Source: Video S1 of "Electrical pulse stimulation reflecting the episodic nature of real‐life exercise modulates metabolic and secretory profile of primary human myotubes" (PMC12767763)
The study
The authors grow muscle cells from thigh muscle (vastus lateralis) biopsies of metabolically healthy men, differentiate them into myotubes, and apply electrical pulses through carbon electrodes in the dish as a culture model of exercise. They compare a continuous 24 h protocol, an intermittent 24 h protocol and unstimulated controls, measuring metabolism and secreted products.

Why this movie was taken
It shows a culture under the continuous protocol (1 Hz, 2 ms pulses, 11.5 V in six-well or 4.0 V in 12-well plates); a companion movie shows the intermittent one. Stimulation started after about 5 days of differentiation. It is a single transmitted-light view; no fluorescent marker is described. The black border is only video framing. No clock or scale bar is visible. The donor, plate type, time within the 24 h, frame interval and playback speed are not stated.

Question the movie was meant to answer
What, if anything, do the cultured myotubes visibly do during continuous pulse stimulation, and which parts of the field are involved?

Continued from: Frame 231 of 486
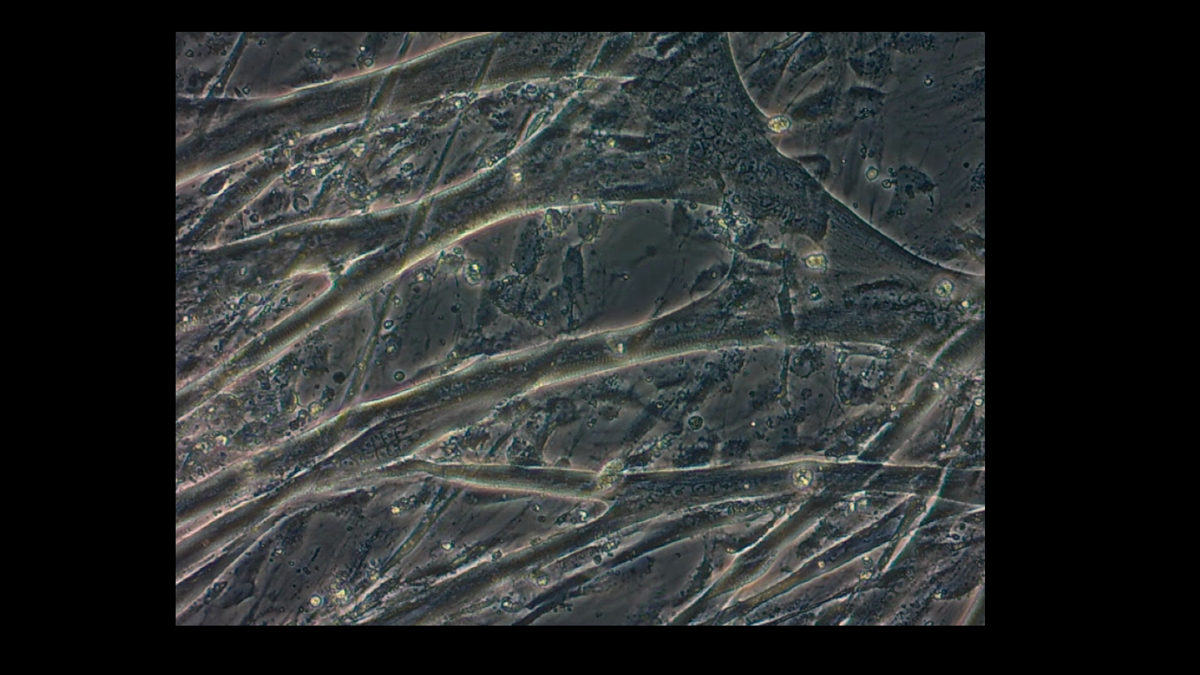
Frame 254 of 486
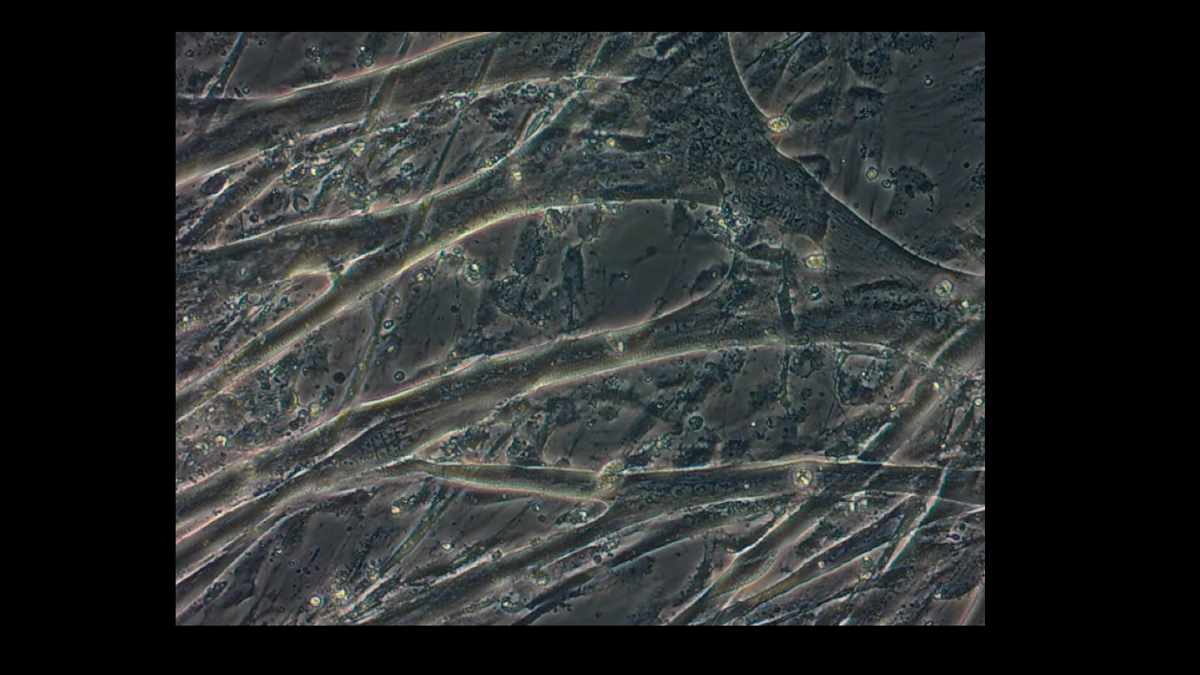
The ninth twitch starts at about frame 236, and by frame 254 the cells are nearly back at rest. The upper central myotube widens slightly as it shortens: near the arm, its upper and lower borders move apart. Muscle keeps almost constant volume, so a shortening segment should thicken, and the widening supports contraction over simple sliding.

The lower border moves only about half as far as the arm on the other side, which may mean that it is better anchored or that the arm adds a pull of its own. The granular cells in the gap between the two central myotubes are drawn a little toward the lower one and then released, so the pull reaches cells that probably do not contract themselves.

There is no new blebbing or detachment, and so no sign of acute damage from the pulses.

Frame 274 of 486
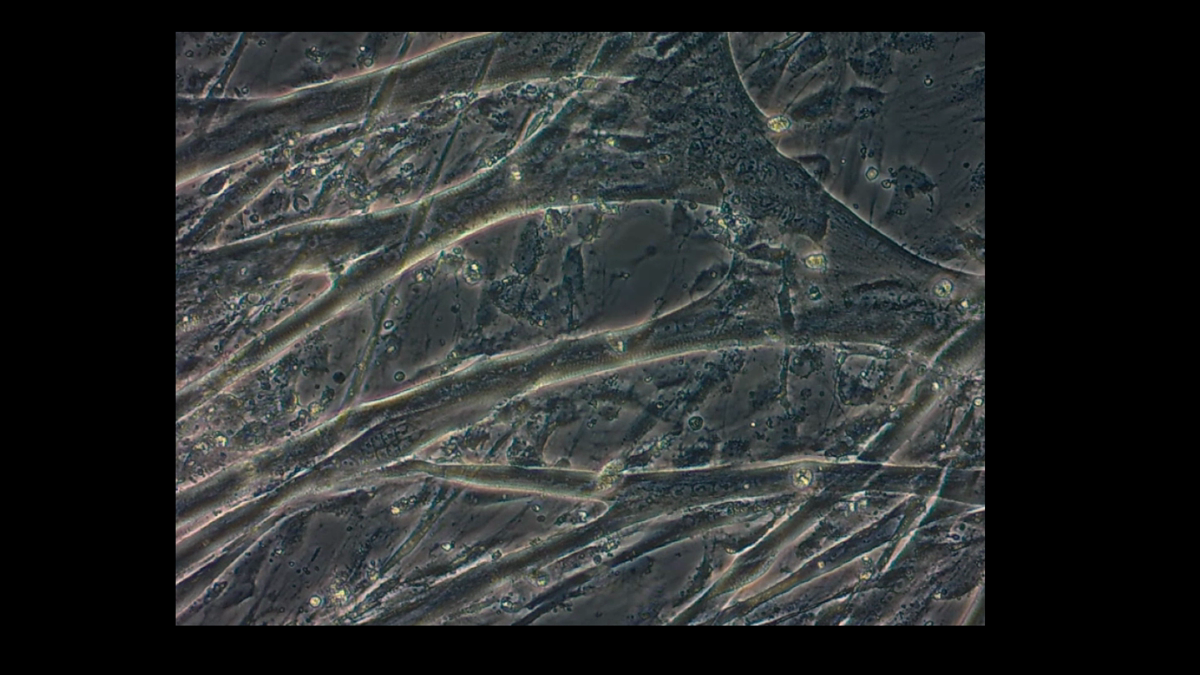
A tenth twitch begins at about frame 264, and by frame 274 most of it has relaxed. The lower central myotube again bows sideways as its ends draw together, and it carries its neighbours: the flat region with the cross-hatched patch shifts by about as much as the myotube beside it and comes back.

The patch moves as a block and not by visible change in its own spacing. I cannot tell whether it is myofibrils or surface folds, but this motion fits passive carriage better than a patch shortening by itself. The sideways bow is probably geometric: a curved cell, or one joined to others at its sides, moves off its axis when tension rises along it or when its neighbours pull on it. That is a guess, since single cells were not cut free or silenced. The beat remains on time, with ten twitches in about 260 frames.

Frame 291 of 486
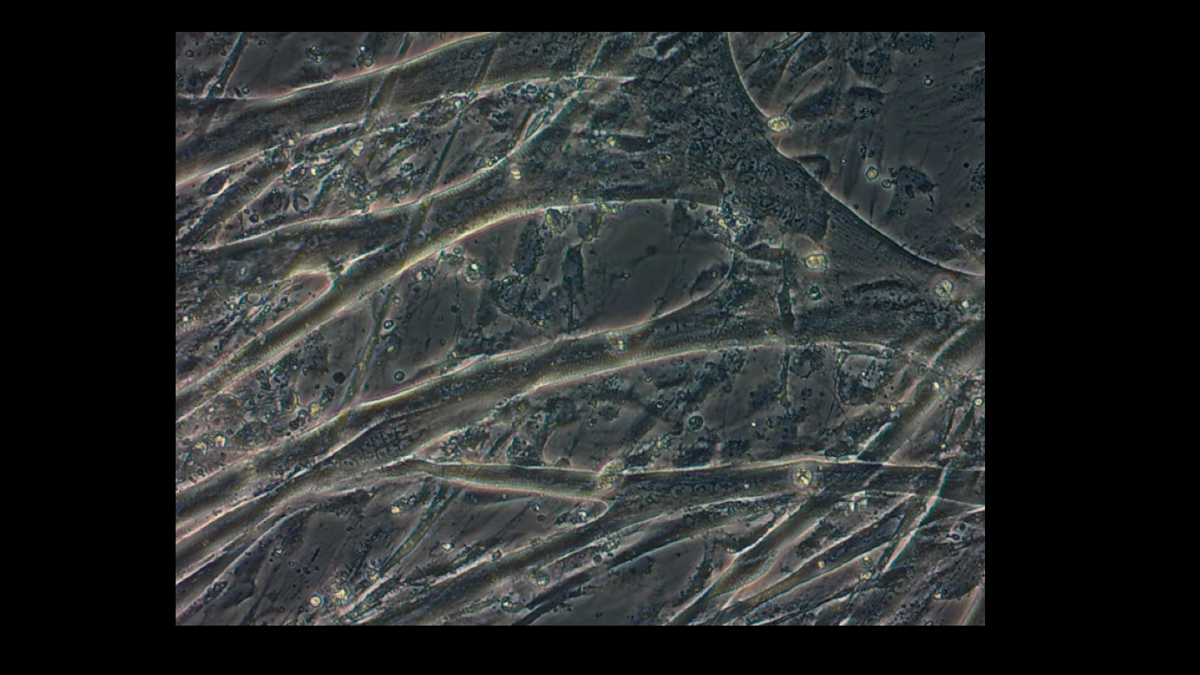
The myotubes complete their relaxation and rest; no twitch begins before frame 291. The arm, sheet and lower myotube settle back to their usual resting positions, so tension is released between beats and does not build up.

The movement that does continue belongs to loose bodies. The one on the upper central myotube creeps on toward that cell's upper border, and the bright body in the rounded cell by the lower border has been edging toward the myotube. Both travel while the muscle is quiet, at much the same pace as during beats, so the twitches are probably not ratcheting them along. Slow flow of the medium, settling, or carriage at the cell surface could each explain it, and nothing here separates them. The cells under and beside these bodies do not travel with them.

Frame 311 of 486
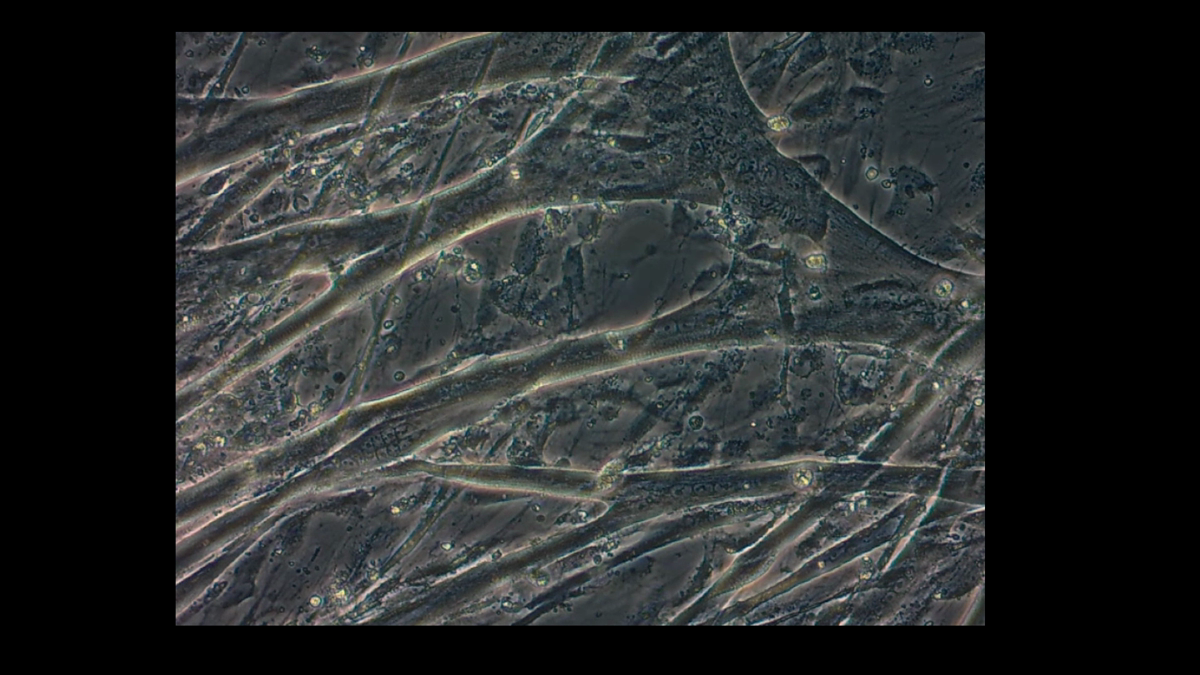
The eleventh twitch starts at about frame 292, and the cells are close to rest again by frame 311. The arm jumps about as far as it did at the first beat, so there is no fatigue over this train. In muscle generally, a falling twitch would suggest incomplete refilling of the sarcoplasmic reticulum or failing excitation; steady twitches suggest that each pulse finds the stores ready, although calcium is not measured.

The timing is steady too, with no extra or missing beats, and the separate myotubes still start together within the two or three frames that the camera can resolve. Contraction spreading from cell to cell by mechanical pull could look nearly as simultaneous, so this does not prove that every moving cell is excited directly. The clearest active parts remain those whose ends draw together: the upper central myotube and the one below it.

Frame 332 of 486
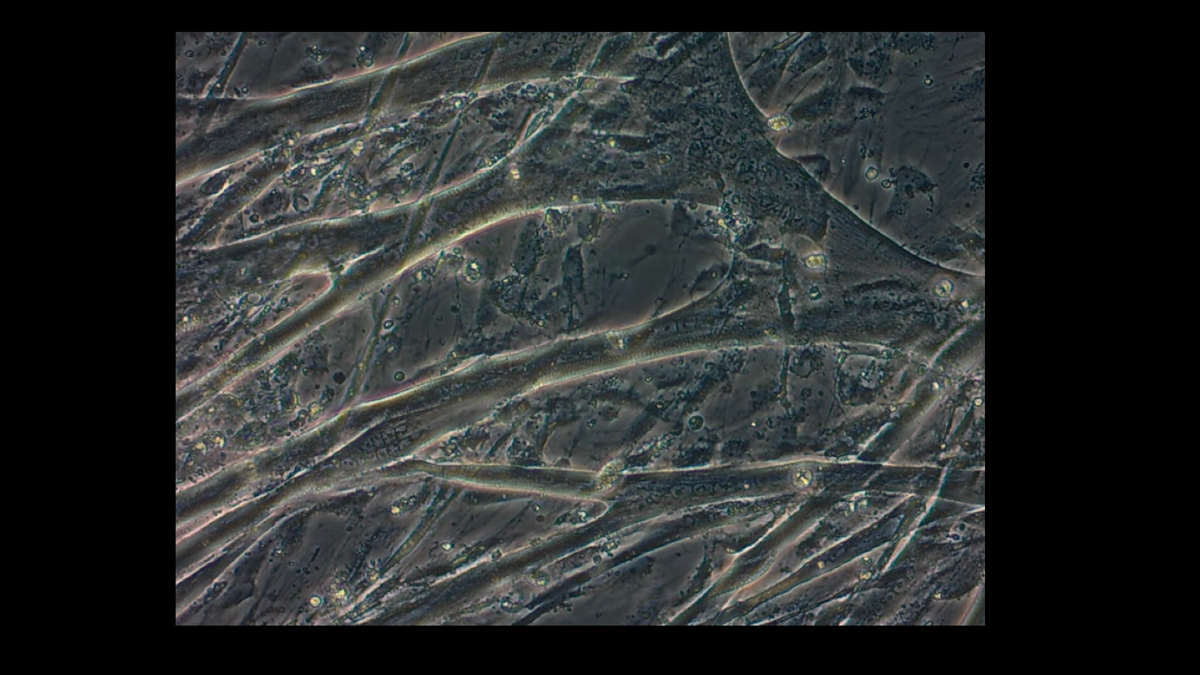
The myotubes twitch a twelfth time, from about frame 322, and frame 332 shows them in the later part of relaxation. The small body on the upper cell is carried with the beat as well as creeping on its own, so some of its change in appearance is real motion of the cell beneath it.

The resting position hardly changes from one gap to the next. Over twelve beats the cells do not settle at a shorter length, so calcium is probably falling low enough between pulses for the sarcomeres to let go. This is what separates a 1 Hz train from a tetanus: in human myotubes that contract well, raising stimulation to 10 Hz does give tetanic contraction [PMC11371365].

No cell detaches or rounds up, so the attachments tolerate the repeated pulling, at least over this short stretch.

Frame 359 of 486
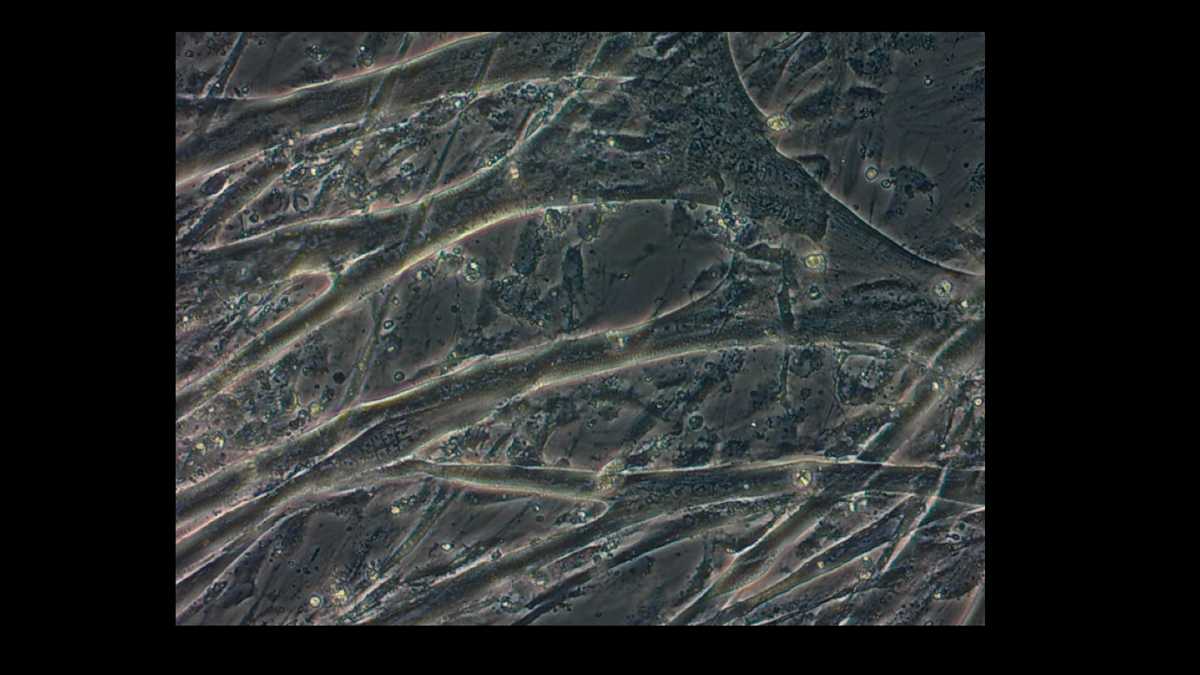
The thirteenth twitch begins at about frame 349, and at frame 359 the cells are relaxing. It reaches well beyond the two central myotubes: the parallel myotubes lowest in the field also shift and return, as do the flat cells between them. Most of the culture moves measurably at each beat, and the sparsely covered area beyond the sheet is the main place that stays still.

Movement alone does not show who pulls. The thinner myotubes and flat cells may be excited and contracting, or simply joined to cells that are. Calcium imaging would separate the two.

The culture's past matters here. Stimulation is reported to speed sarcomere assembly in mouse C2C12 myotubes, so hours of pacing could strengthen the response. These cells already beat, but the time within the 24 h protocol is not stated, so I cannot say whether the pulses helped to build this ability.

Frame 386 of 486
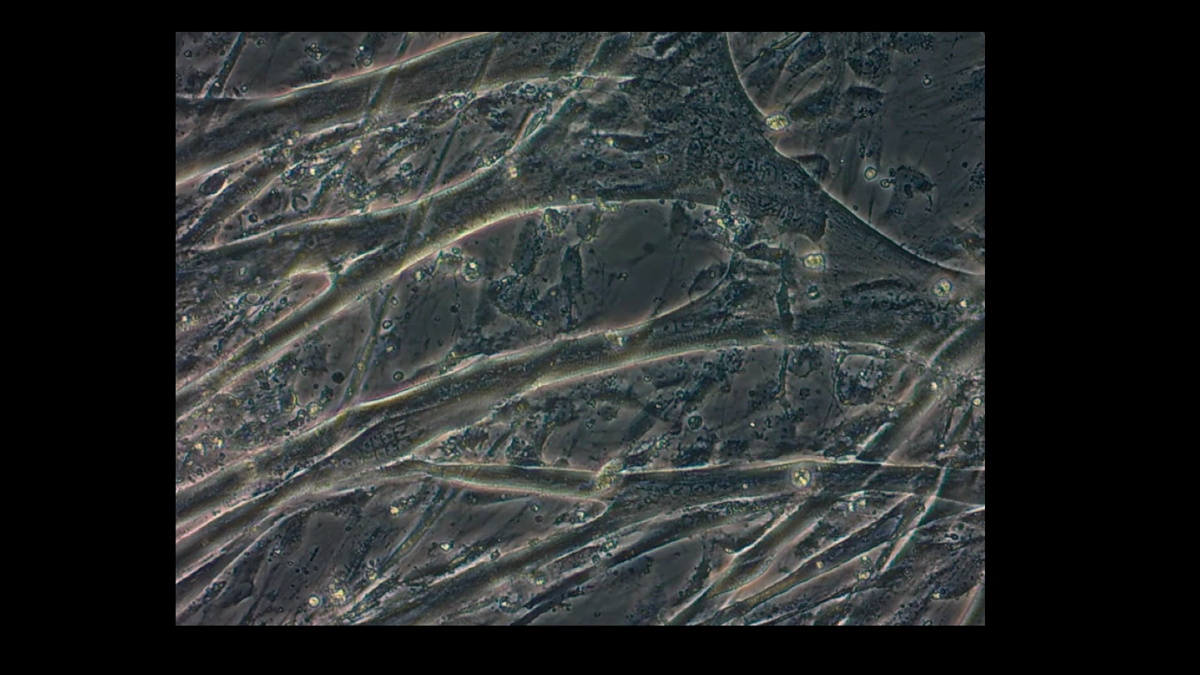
The myotubes twitch a fourteenth time, from about frame 380. Shortly before it, near frame 372, the whole field slides slightly in one direction and does not return, so that shift is probably the stage or dish. The beat is distinct: it is uneven between cells, and it is already reversing by frame 386.

The upper central myotube shows why attachment does not hide contraction. Its middle segment shortens at each beat, while the stretch toward the end far from the sheet is slightly lengthened, as if stronger sarcomeres were pulling on a weaker or more compliant part. In other muscle, unequal segments in series do exactly this. The sheet, by contrast, is carried along with little change in its own length, so it may act more as a passive load than as a source of force. These strains are very small, and I am only moderately sure of them.

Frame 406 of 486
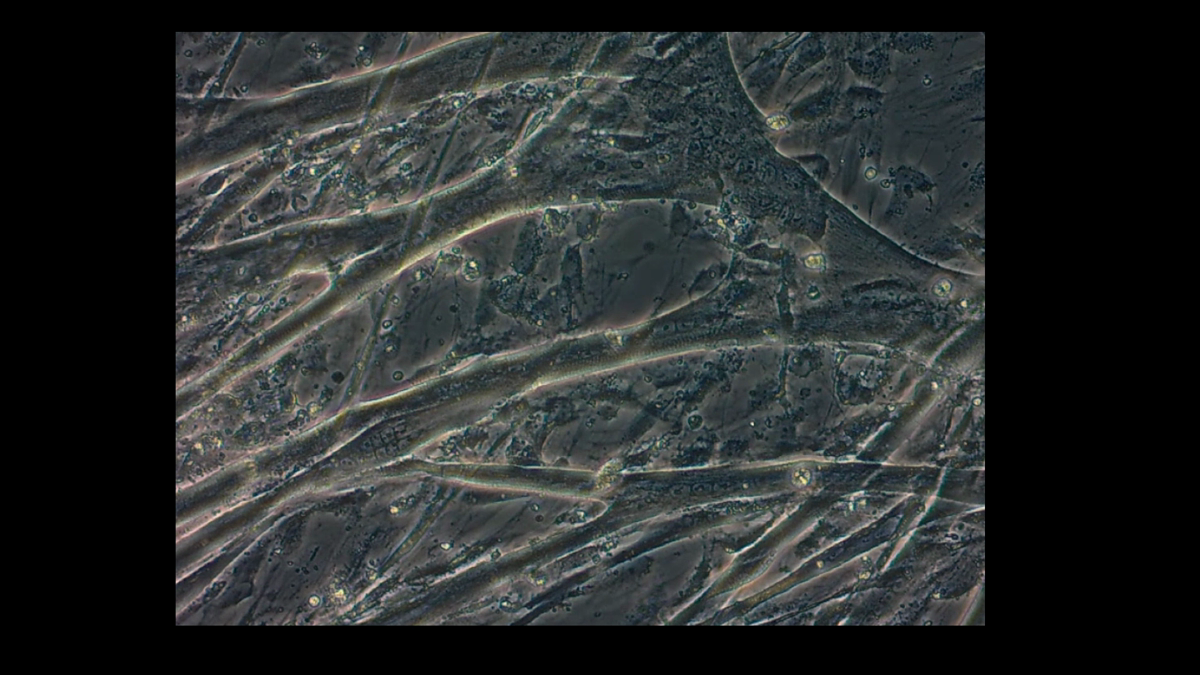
The myotubes finish relaxing from the beat at about frame 380 and then rest until frame 406, with no new twitch. The arm, the sheet and the lower myotube settle and stay put, and the granular cells between the two central myotubes are no longer pulled.

Rest between beats still costs energy. In muscle generally, SERCA uses ATP to return calcium to its store, the Na⁺/K⁺-ATPase restores the ion gradients, and the myosin cycle has used more during the twitch itself. Here, with each beat visible but shortening very little, the load is probably close to isometric, so the ATP goes into tension and ion pumping more than into movement. That could be how such small twitches still change metabolism over 24 h, although this view cannot measure it.

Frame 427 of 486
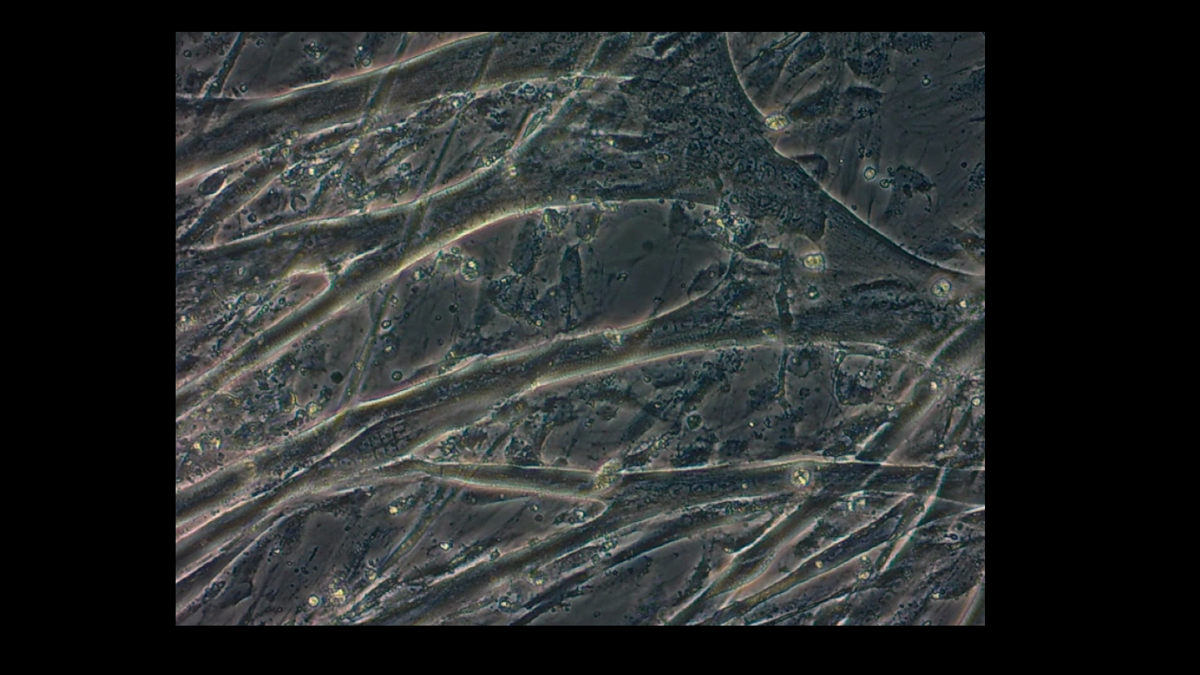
The fifteenth twitch begins at about frame 407 and has largely relaxed by frame 427. It is as large as the early ones, with the arm moving most and the lower myotube again moving the opposite way. A slow drift of the whole view also runs through this interval; cells and most loose bodies share it, so it is not shortening.

This persistence is notable for human cells. Primary human myotubes often contract poorly under pulses, partly because they are flat and tightly stuck to the dish [PMC6695424], and in one study they were almost incapable of contracting without added IGF1 [PMC11371365]. Here the banded, well-developed myotubes probably make the difference, but their culture conditions are not shown. The movement is easily missed because it is only a few per cent of a cell's width and lasts a fraction of a second.

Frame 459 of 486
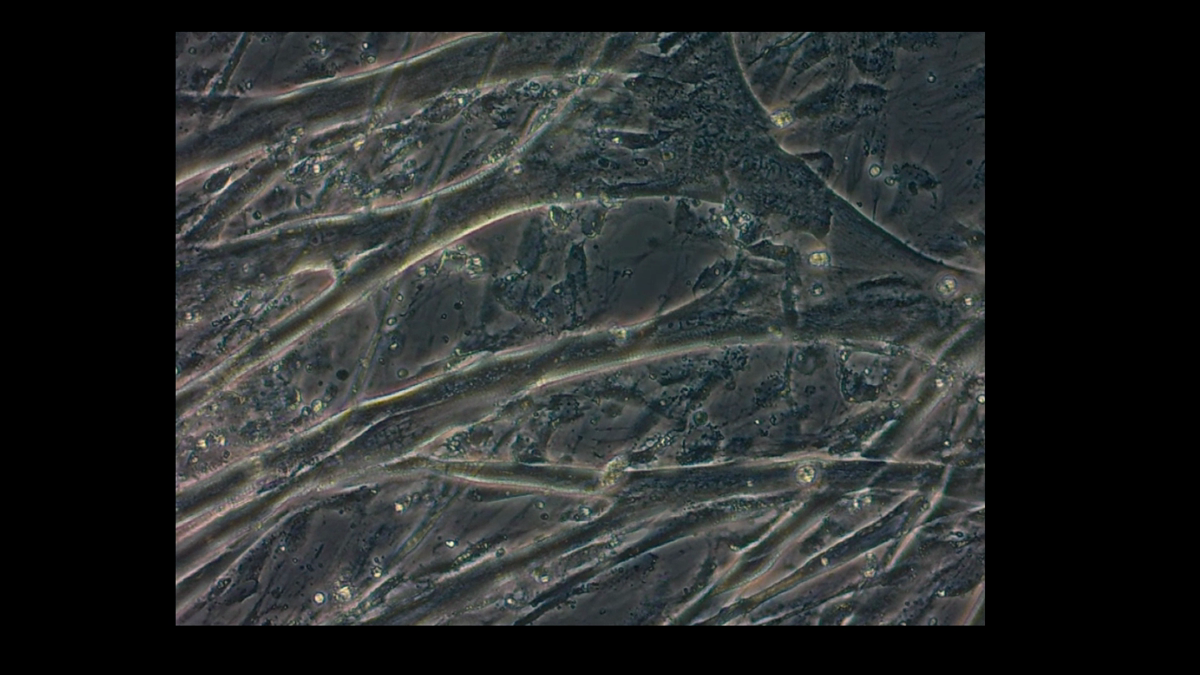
The myotubes twitch a sixteenth time, from about frame 434, with the arm moving as far as in the first beats. The next change is different in kind. From about frame 445 to 457 the whole field jumps in several steps and softens in focus. Myotubes, mononucleated cells and loose bodies all move by a similar amount, and the last position is kept.

A twitch draws the ends of a myotube toward each other, leaves the sparsely covered area still and then reverses. This shared shift does none of these, so it probably comes from the dish, stage or focus, like the disturbance at the very start.

The sixteen beats are 27 to 31 frames apart and average about 28.5, so at one pulse per second playback is close to real time. There is still no sign of sustained contraction or damage in the cells before the disturbance.

